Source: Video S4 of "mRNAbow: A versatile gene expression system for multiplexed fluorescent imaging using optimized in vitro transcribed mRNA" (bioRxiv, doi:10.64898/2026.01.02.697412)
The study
The authors make capped, chemically modified mRNAs encoding fluorescent proteins and biosensors, deliver them to cultured cells, tissue slices and embryos, and test how they are expressed and whether the encoded reporters behave as expected.

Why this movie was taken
It is part of a test of cytoskeletal reporters in live primary cells. Cultured rat hippocampal neurons (from P0 Sprague-Dawley pups) were transfected by lipofection with capped, 5-methylcytidine-modified mRNA encoding EB3-mStayGold (green). EB3 binds the plus ends of growing microtubules, so moving spots ("comets") report microtubule growth. Single panel with tracking overlay: coloured lines are comet trajectories; magenta circles appear to mark detected spots, and the line colour code is not explained. The matching figure calls the region a dendrite segment, while the video legend mentions axons and dendrites. Frames are about 2.4 s apart, with a printed clock from 0.0 to 79.9 s. Scale bar 1 µm.

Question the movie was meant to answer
How do EB3 spots move along this neuronal process, in which direction or directions, and do their paths change over time?

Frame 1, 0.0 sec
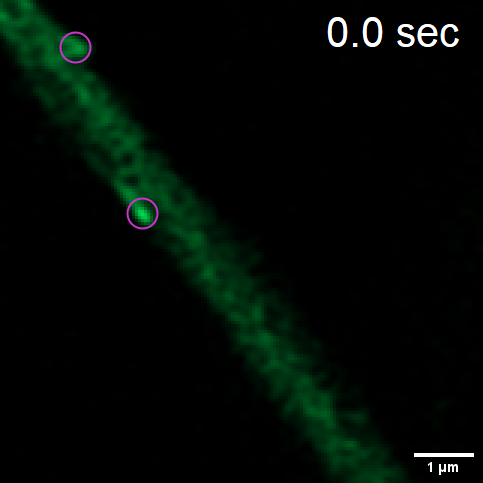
This neuronal process is packed with microtubules, the tracks for cargo transport, whose plus ends alternate between growth and shrinkage. EB3 binds the GTP-like tubulin lattice just behind a growing plus end and exchanges in under a second (PMC6398475), so it forms a comet that travels with the tip and fades when growth stops. The neuron is translating EB3-mStayGold from the delivered mRNA, and the movie will ask which way tips grow. In other work, axonal plus ends point almost uniformly away from the soma, whereas mammalian dendrites contain both orientations (PMC5746200); two-way comets would therefore favour a dendrite.

At the start, the process, roughly a micrometre wide, holds a diffuse pool of reporter, probably unbound EB3 plus some weakly bound along the lattice, with small dim gaps that could be organelles excluding it or simply noise. Two spots are detected. The brighter lies at one edge of the shaft and trails a fainter streak toward the second, dimmer spot, as expected of a comet whose tip is growing away from that second spot. Growth is only inferred from this shape, since no displacement has been recorded yet. No soma is in this view, but the companion wide-field movie of the same neuron places it about 4–5 µm beyond the end toward which the brighter comet points, so growth that way would run toward the cell body.

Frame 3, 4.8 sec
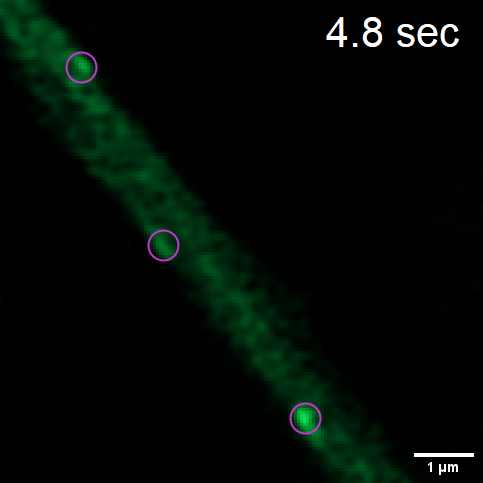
At least one microtubule is polymerising steadily through this segment. The comet at the shaft edge moved away from the other original spot, as its tail predicted, covering about 0.65 µm in 4.8 s, or roughly 0.13 µm/s, within the range reported for neuronal plus ends. It dimmed while still advancing, so its tip probably carries less EB3 as the GTP-like cap shortens, although drift out of focus would look the same.

A bright third spot has appeared at the far end, on the same edge. Its faint tail points away from the first comet, and a weak patch lay about 0.6 µm behind it 2.4 s earlier, so this tip may be growing toward the first comet at about 0.25 µm/s. If later frames confirm this, the microtubules here have mixed polarity, favouring a dendrite.

The other original spot dropped out of detection at 2.4 s, so the spot now found about 0.35 µm away may be the same comet or a new one.

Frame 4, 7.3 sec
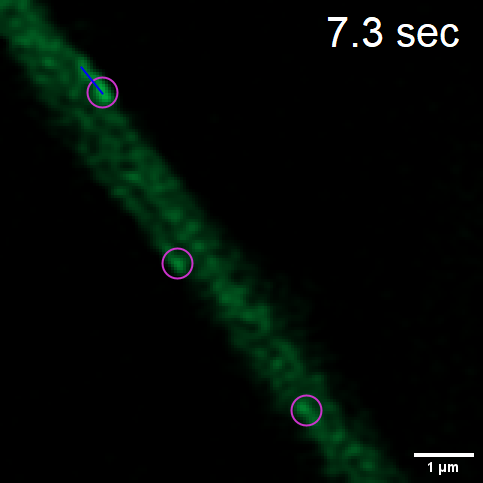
Two microtubules now appear to be growing the same way along this process. The comet found near the other original spot has advanced about 0.55 µm toward the first comet, or 0.22 µm/s, leaving a faint streak behind it; the tracker links this step. A weak patch already lay close to its new position, so a switch between neighbouring tips remains possible. The first comet moved a further 0.4 µm in the same direction, at about 0.16 µm/s, and is slightly brighter. Its earlier dimming was therefore probably brief EB3 or focus fluctuation rather than a cap running out.

The far-end spot has dimmed sharply and shifted only about 0.13 µm toward the other two, near the localisation error for so faint a spot. If it is one tip, its growth probably slowed or paused as EB3 left the shrinking cap, though defocus could also dim it. Opposite-direction growth therefore remains unconfirmed.

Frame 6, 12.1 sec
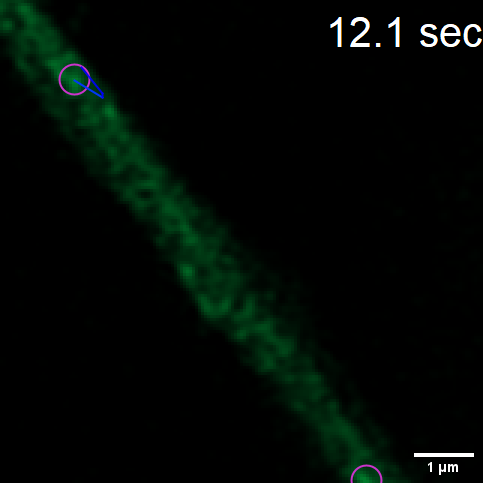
The near comet's tip probably kept growing in its earlier direction, but more slowly. It dimmed and advanced only about 0.1 µm by 9.7 s. The tracker then jumps 0.55 µm backward and toward the middle of the shaft, to a diffuse patch, while a brighter undetected spot lies about 0.25 µm ahead on the same edge, where a comet growing at 0.1 µm/s would be. The plotted reversal is therefore probably a false link: EB3 leaves a shrinking end, so a comet should not simply turn round. A separate tip growing the opposite way remains possible.

The first comet is no longer detected, though a faint spot 0.2 µm ahead suggests a slowed tip. The original far-end spot is gone, and another lies 1.5 µm closer to the soma, at the end of the segment, too far to link confidently. All three spots weakened together at 9.7 s, so a focus shift may have contributed alongside local EB3 loss. Opposite-direction growth is still unproven.

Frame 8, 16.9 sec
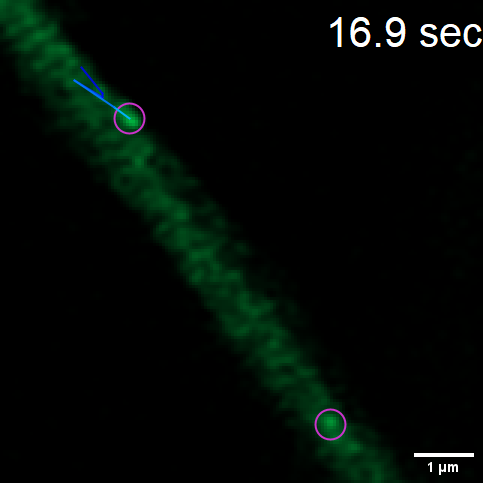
Microtubules in this segment now seem to be growing in both directions, although the opposing growth still rests on unlinked spots. The near comet's tip scarcely advanced by 14.5 s but regained EB3, then grew about 0.3 µm by 16.9 s (0.13 µm/s), staying bright. Its cap probably recovered after a slowdown, though refocusing could contribute. The tracker jumps about 0.8 µm forward from the inner patch to rejoin this spot, whose position continues from the spot it missed at 12.1 s, which strengthens the case that the plotted reversal was a false link.

At the far end, a spot moved about 0.3 µm away from the soma by 14.5 s. A brighter, detected spot then lies 0.8 µm further toward the near comet, with a fainter one between. A single tip would have accelerated to 0.34 µm/s; alternatively, the fainter spot is the original, still advancing at about 0.12 µm/s, and the bright one is another tip. Both readings put a plus end facing the near comet, favouring mixed polarity and a dendrite.

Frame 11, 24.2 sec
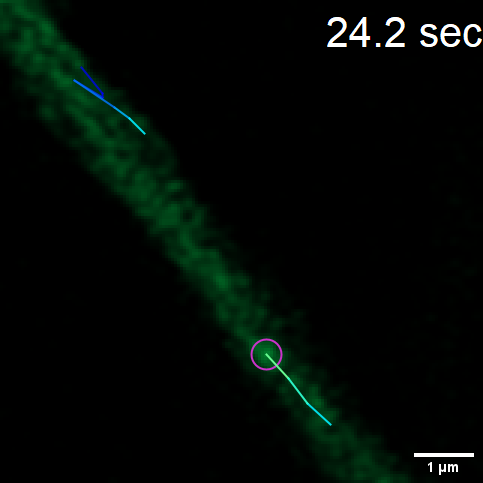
Microtubules are growing in opposite directions within this one short segment, and the opposing growth no longer rests on unlinked spots. The far-end tip took three consecutive linked steps toward the near comet, each about 0.5 µm, covering 1.6 µm in 7.3 s at a steady 0.22 µm/s. Its comet dipped in brightness at 21.8 s and partly recovered by 24.2 s without any change in speed, so EB3 occupancy or focus probably fluctuated while polymerisation held steady.

The near tip kept growing the other way, advancing 0.37 µm by 19.4 s (0.15 µm/s). Detection then failed, but a faint spot 0.35 µm ahead at 21.8 s suggests growth continued; by 24.2 s no clear comet remains, consistent with a pause, catastrophe or defocus.

An undetected faint spot also follows the far-end comet until 21.8 s, possibly a second tip, then barely moves.

Such mixed polarity supports a dendrite and, in other work, lets a motor carry cargo both ways. The companion wide-field movie puts the soma beyond the far end, so the far-end tip is growing outward along the process and the near tip toward the cell body.

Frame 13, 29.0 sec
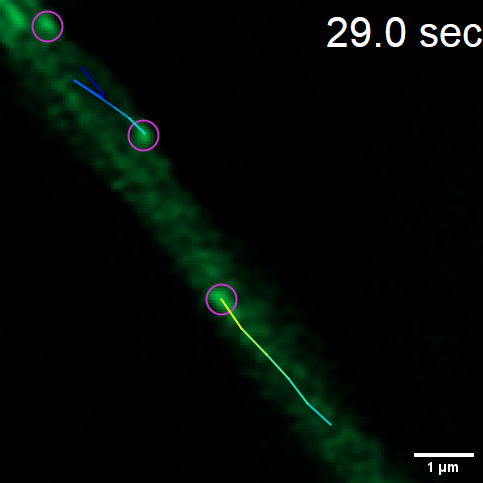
The far-end microtubule keeps polymerising without a break: its tip took two more linked steps of about 0.6 µm, or 0.25 µm/s, bringing the run to roughly 2.8 µm in 12.1 s. The comet stayed rather faint at 26.6 s and then gained EB3 by 29.0 s, so its brightness was probably fluctuating through binding or focus rather than reporting a failing cap.

Other plus ends become EB3-rich at the opposite, distal end of the segment. Two spots appear there at 26.6 s; by 29.0 s one lies about 0.65 µm closer to the soma, with a bright patch behind it. If it is one tip, it grew toward the far-end comet at about 0.27 µm/s, but the tracker drew no link.

Another bright comet appears almost exactly where the near comet was last detected at 19.4 s, with no clear spot there in the two preceding frames. It could be a microtubule that shrank back and was rescued, or a different tip entering focus; its direction is not yet readable.

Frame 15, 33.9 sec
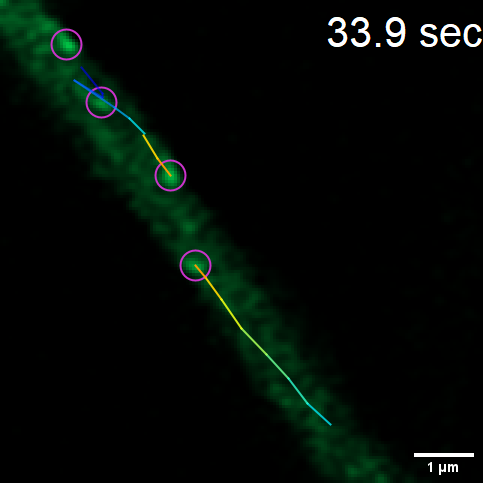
Microtubule tips are now approaching each other along the segment. The comet that appeared at 29.0 s reveals its direction: in two linked steps it grew about 0.8 µm toward the far-end tip (0.19, then 0.15 µm/s), staying bright. It follows nearly the same edge as the earlier near comet, which fits regrowth of that microtubule after rescue, or a neighbour on the same path.

The far-end tip is still growing the opposite way but slowing, from about 0.25 to 0.18 and then 0.11 µm/s, and its comet is dimmer than at 29.0 s. Together these suggest a shrinking GTP-like cap, perhaps before a pause or catastrophe, though focus could account for the dimming. The two tips are still about 1.6 µm apart, so contact did not cause the slowing.

Behind the near comet, two more comets lie side by side at 31.5 s. One, near the middle of the shaft, is about 0.7 µm ahead of the bright patch seen at 29.0 s; if this is one tip, it grew the near comet's way at about 0.3 µm/s, but it is lost by 33.9 s. The other, an edge spot the tracker missed at 31.5 s, then advances about 0.4 µm, probably another tip growing the same way. A newly detected spot ahead of it has no reliable predecessor.

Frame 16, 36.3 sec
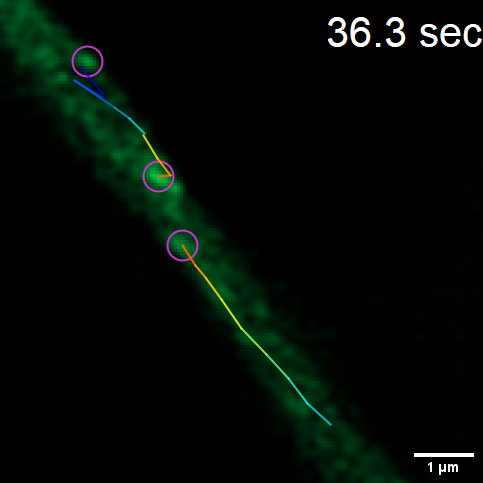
Plus ends are still growing toward each other from both sides. The far-end tip has sped up slightly, advancing about 0.4 µm (0.16 µm/s, up from 0.11), although its comet is faint. The slowing I read as a possible prelude to catastrophe was therefore probably only a fluctuation in growth rate.

The near comet's track turns about 0.2 µm sideways, onto a bright spot nearer the middle of the shaft that had no clear predecessor. An undetected EB3 patch lies about 0.25 µm ahead of the comet's last position on its original edge, so the microtubule probably kept growing at about 0.1 µm/s while the tracker switched to a neighbouring tip. A sideways-bending microtubule is possible but less likely.

Behind them, the trailing edge spot apparently advanced another 0.45 µm (0.19 µm/s), though it dimmed and no link was drawn; this strengthens the reading of a further tip growing the near comet's way. The spot just ahead of it has faded, through EB3 loss or defocus.

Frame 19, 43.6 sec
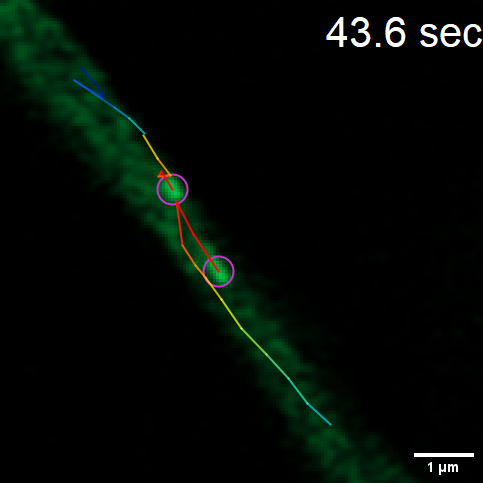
Two opposing plus ends drew level and probably passed each other, and growth toward the far end now dominates. The far-end track seems to reverse after 36.3 s, but the tip itself probably did not turn. Its last link before that reversal would need a jump of 0.74 µm, onto a spot lying only about 0.2 µm ahead of the near comet's undetected patch. The tracker therefore probably switched to that comet, whose tip then grew 0.6 and 0.77 µm in successive steps (about 0.25, then 0.32 µm/s). Its comet brightened at 41.1 s as it sped up, as expected when faster growth lengthens the EB3-binding cap, though refocusing could contribute.

The original far-end tip may have reached an undetected spot on the opposite edge by 38.7 s, almost level with the near comet but about 0.4 µm across the shaft from it. It is then lost, through EB3 loss or defocus, so it was not followed beyond the meeting point.

Behind, the trailing edge comet advanced another 0.44 µm by 38.7 s, then faded. A bright spot returns near the centre at 43.6 s; with detection lost at 41.1 s, it could be a recovering tip or a new one.

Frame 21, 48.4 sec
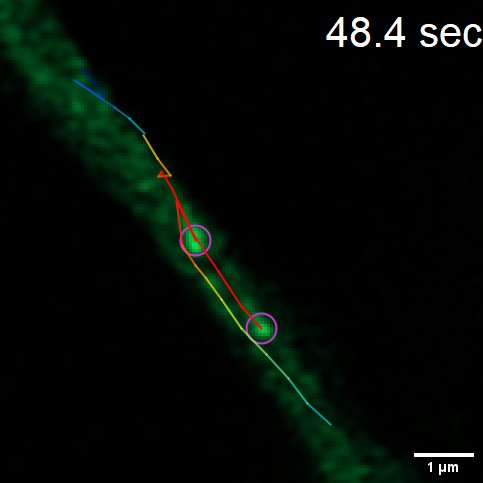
Two microtubules are now growing the same way, toward the far end, one behind the other. The leading tip advanced 0.70 µm and then 0.50 µm (about 0.29, then 0.21 µm/s), bringing its run since 38.7 s to roughly 2.6 µm. This sustained growth supports the reading that the tracker switched comets when the far-end track appeared to reverse. The comet looks more compact after slowing, which would fit a shorter EB3-binding cap, though the change is small.

The spot that returned near the centre at 43.6 s is a growing tip: two linked steps carried it 0.94 µm at a steady 0.2 µm/s, with a faint tail behind. It follows the leader's path within about 0.1 µm, probably on a neighbouring microtubule in the same bundle.

No clear opposing comet is visible. The leader nevertheless passes about 0.2–0.3 µm beside the earlier far-end tip's path, suggesting that oppositely oriented microtubules lie close together here.

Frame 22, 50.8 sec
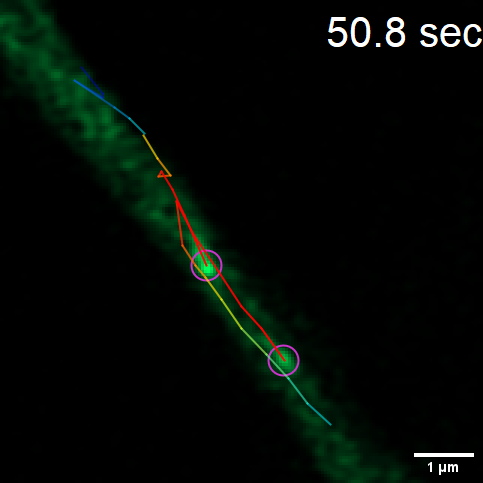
Both microtubules keep growing toward the far end without a break. The leading tip advanced about 0.66 µm (0.27 µm/s, up from 0.21), so its earlier slowing was probably a normal fluctuation in growth rate; its run since 38.7 s is now roughly 3.3 µm. Its comet kept almost the same brightness. Faster growth would be expected to lengthen the EB3-binding cap, but a speed change this small could easily be hidden by noise or slight refocusing.

The follower added 0.46 µm at an almost unchanged 0.19 µm/s, and its comet is bright at the front with a clear tail behind, as expected where EB3 binding sites mature and disappear along older lattice. The gap between the tips widened from about 1.85 to 2.05 µm, so they grow at separate rates.

Both now lie within about 0.15 µm of the earlier opposing tip's path, strengthening the case for oppositely oriented microtubules packed side by side. No new opposing comet is clear.

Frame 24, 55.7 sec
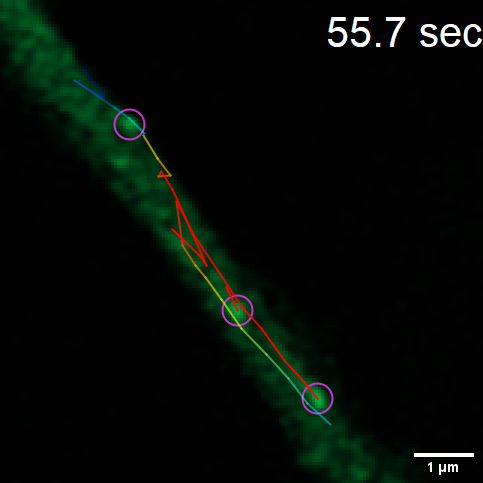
Three microtubules now appear to be growing toward the far end. The leading tip is slowing, advancing 0.50 µm and then 0.35 µm (about 0.21, then 0.14 µm/s), for a run of roughly 4.1 µm since 38.7 s. Its comet brightened at 53.2 s, just as it slowed, then dimmed but stayed distinct, so this tip still has an EB3-binding cap and its brightness does not simply follow its speed.

The follower probably grew another 0.9 µm at about 0.2, then 0.17 µm/s, although its comet is dimmer and more diffuse. The tracker instead carries its old line backward onto a second, somewhat dimmer spot detected just behind it at 53.2 s, and then to a place with no marked spot, while starting a new track on the forward spot. The follower's reversal is therefore probably false. The second spot could be leftover tail signal, or a separate tip growing away from the far end, since a weak patch lies about 0.5 µm further that way at 55.7 s.

On the edge where the near comet grew at 16.9 s, a faint EB3 spot appears at 53.2 s and moves about 0.25 µm toward the far end. It may be regrowth or a neighbouring microtubule in the same bundle, but one small step is tentative.

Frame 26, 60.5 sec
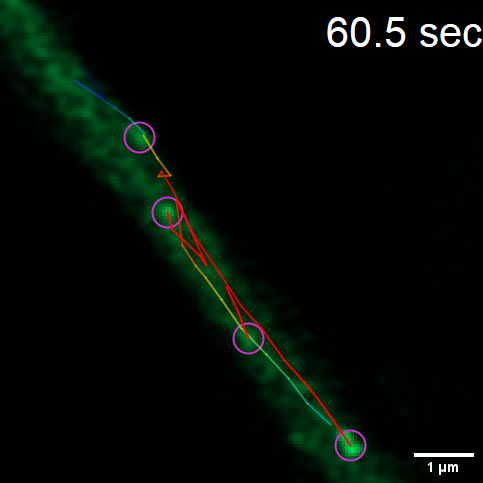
Plus ends are probably growing in both directions again. A spot detected at 58.1 s became bright and compact by 60.5 s and moved about 0.3 µm away from the far end, roughly 0.12 µm/s. It lies where the follower's old line ended without a marked spot. Together with the second spot behind the follower at 53.2 s and the weak patch at 55.7 s, its positions advance about 0.95 µm in 7.3 s (0.13 µm/s), so the line probably jumped to a separate, oppositely growing tip rather than to tail signal. Some of these spots are weak, so chance alignment remains possible.

The leading tip continued toward the far end at about 0.18, then 0.22 µm/s, bringing its run to 5.1 µm. Its comet dimmed, then brightened strongly, as expected if EB3 occupancy or focus recovered without growth stopping. The follower slowed to about 0.08, then 0.13 µm/s and stays faint, suggesting a smaller cap, though its linkage is less secure.

The edge spot on the near comet's old path crept another 0.28 µm (0.06 µm/s). Its continued same-way motion supports a slow-growing tip.

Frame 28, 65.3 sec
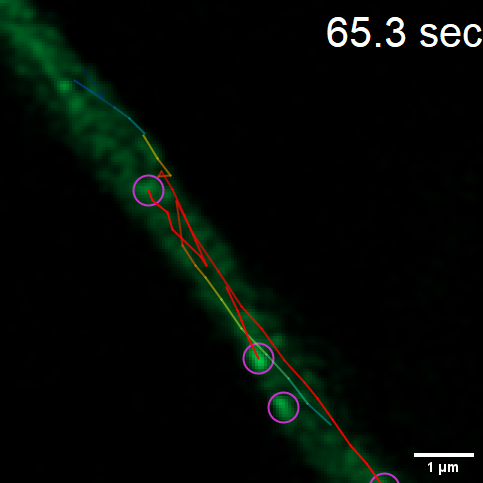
Plus ends are growing both ways again, and the evidence is now firmer. The tip moving away from the far end added about 0.3 and then 0.2 µm (0.13, then 0.08 µm/s), so chance spots are less likely. It dims as it slows, consistent with a shrinking EB3-binding cap.

A second opposing tip probably emerges behind the leader. A weak edge patch at 60.5 s became a compact comet that shifted about 0.25, then 0.35 µm toward the follower, its dimmer end pointing backward as expected of a tail. No link is drawn yet.

The leader kept growing at about 0.17, then 0.21 µm/s, reaching the field's edge after roughly 6 µm. The follower went undetected at 62.9 s, then returned much brighter about 0.37 µm ahead, suggesting slow net growth (0.08 µm/s) with EB3 or focus recovery. Its line already reached that position during the gap, so the unmarked line end at 55.7 s was probably gap-bridging too.

The slow edge tip advanced another 0.24 µm, then lost detection.

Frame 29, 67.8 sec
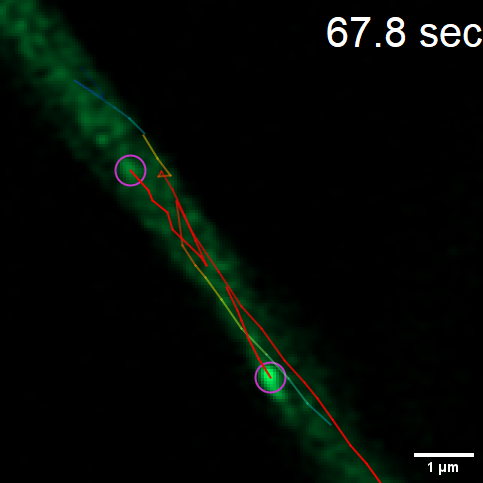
Two oppositely growing microtubules now seem to be meeting in the dendrite-like segment. The follower and the second opposing tip were about 0.9 µm apart, and a single, much brighter comet now lies between their last positions. The tracker assigns it to the follower, which would have grown 0.37 µm (0.15 µm/s). But its dimmer tail points toward the far end, as expected of the opposing tip, which would have covered about 0.55 µm (0.23 µm/s). Two overlapping comets would explain both the brightness and the missing second spot; one tip gaining EB3 while the other lost it remains possible. The next frames should show whether they pass.

The first opposing tip sped up, adding about 0.44 µm (0.18 µm/s, up from 0.08) while staying faint. Its slowing and dimming were therefore probably a passing fluctuation rather than a failing cap, and its polarity is now well supported.

The leader's tip has left the view, so its fate is unknown.

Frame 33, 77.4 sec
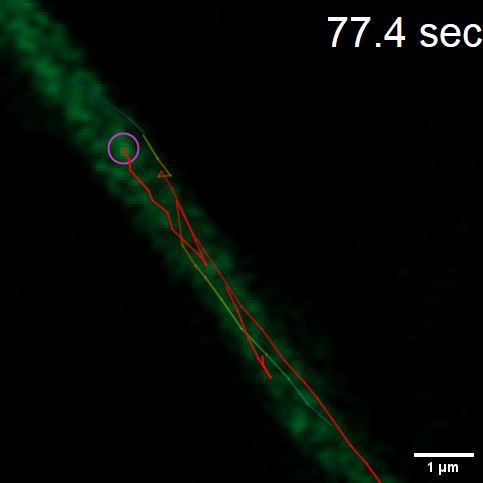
The two opposing microtubules passed each other, so the single bright comet at 67.8 s was probably two overlapping ones. It split by 70.2 s into two spots that kept separating. The one that fits the follower continued toward the far end at about 0.1 µm/s, still compact at 75.0 s and visible, though undetected, about 0.25 µm further on at 77.4 s. The other went the opposite way at about 0.1, then 0.06 µm/s, dimming until it was lost by 75.0 s, which suggests EB3 loss before a pause or catastrophe, or defocus. The tracker gave the follower's line to this tip, so the short backward hook is probably another identity switch. Oppositely oriented microtubules can therefore share the shaft without stopping one another. The opposing tip slowed after the crossing, but the follower's rate was close to its slow net growth before it, so the encounter need not have slowed either.

The first opposing tip nearly paused, advancing only about 0.15 µm over 7 s with detection lost, then added about 0.23 µm (0.1 µm/s). It remains faint, so the resumed growth is tentative.

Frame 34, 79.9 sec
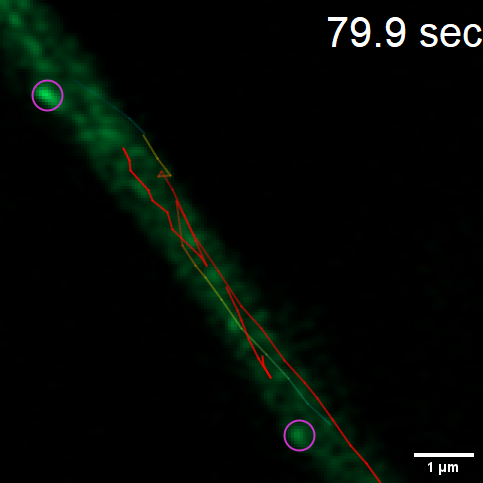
Microtubules are still growing in both directions as the movie ends. The follower's tip regains detection about 0.2 µm further toward the far end (0.09 µm/s), so its slow growth since the crossing was sustained. The first opposing tip is no longer detected; a diffuse patch 0.35–0.4 µm ahead could be the same tip still growing, but a pause or defocus fits as well.

A bright comet has appeared near the distal end of the segment, about level with the near comet's first position but on the opposite edge. It lies about 1.5 µm from that opposing tip, too far for the tip to have grown in 2.4 s. A weak patch lay close by one frame earlier, so a microtubule there probably gained EB3, through rescue or new growth, or entered focus. Its dimmer tail points toward the far end, suggesting growth away from the soma, but no displacement confirms this.

Over 80 s, plus ends mostly kept their direction while their speeds fluctuated; the sharp track reversals were probably identity switches. Mixed polarity supports a dendrite. With the soma lying beyond the far end, tips growing toward that end belong to minus-end-out microtubules and the opposing tips to plus-end-out ones.

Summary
This neuronal process holds microtubules of both orientations, and EB3 from the delivered mRNA marks their plus ends only while they grow. The companion wide-field movie of the same neuron shows the soma about 4–5 µm beyond the far end, so tips growing that way head toward the cell body. From 0 to about 19 s, tips grew toward the soma at roughly 0.1–0.2 µm/s. From 16.9 to 36.3 s, a tip entering from the soma side grew outward at about 0.1–0.25 µm/s; it drew level with an oncoming tip around 38.7 s and was then lost. A leading tip then grew about 6 µm toward the soma before leaving view after 65.3 s. A follower, clearly tracked from 43.6 s on nearly the same path, was still advancing slowly at 79.9 s. Outward growth was clear again from 58.1 s, perhaps from 53.2 s, and two oppositely growing tips overlapped at 67.8 s and separated by 70.2 s. Tips sped up, slowed, faded and reappeared, as expected of dynamic microtubules, although focus changes could also hide comets. No shrinkage was seen directly.

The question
Largely answered. EB3 comets moved in both directions along the process, mostly at 0.1–0.3 µm/s, and individual tips generally kept their direction. The linked outward run from 16.9 to 36.3 s (about 3.9 µm), the soma-directed leader from 38.7 to 65.3 s and the outward tip from 58.1 to 67.8 s are the best evidence. Paths were nearly straight, with changing speeds. The sharp turns at 12.1, 36.3–41.1, 53.2–55.7 and 70.2–72.6 s were probably tracker switches between neighbouring tips, which 2.4 s sampling cannot exclude or prove. Outward comets mark plus-end-out microtubules and soma-directed ones minus-end-out. The mixture argues against a mature axon and supports a dendrite, though young neurites of rat hippocampal neurons are also mixed (PMC12718633).

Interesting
Soma-directed comets were at least as prominent here as outward ones. In other work, dynamic dendritic microtubules are mostly plus-end-out, and minus-end-out ones more stable (PMC5746200). One 10 µm segment over 80 s is too small to contradict that; counting comets in many proximal dendrites would test it.

Opposing tips passed at 67.8–70.2 s without stopping. Microtubules of opposite polarity may lie side by side, close enough for crosslinkers or motors to bridge them. Slowing caused by the crossing is doubtful, since the follower had already slowed by 58–60 s. Faster imaging of many crossings, with super-resolution of microtubule orientation, would test this.

A comet appeared at 29.0 s almost where another was lost after 19.4 s, and the follower later retraced the leader's path. This could mark a rescue site or a shared bundle. Confidence is low; labelled tubulin with EB3, mapped against rescue factors such as CLASP, could separate regrowth from neighbouring tips.

Comet brightness followed speed only loosely: the leader was brightest at 53.2 s as it slowed, and dimmed at 58.1 s as it picked up slightly. EB3 occupancy may vary independently of growth, but defocus is equally plausible. Fast volumetric imaging alongside a tubulin label could distinguish them.

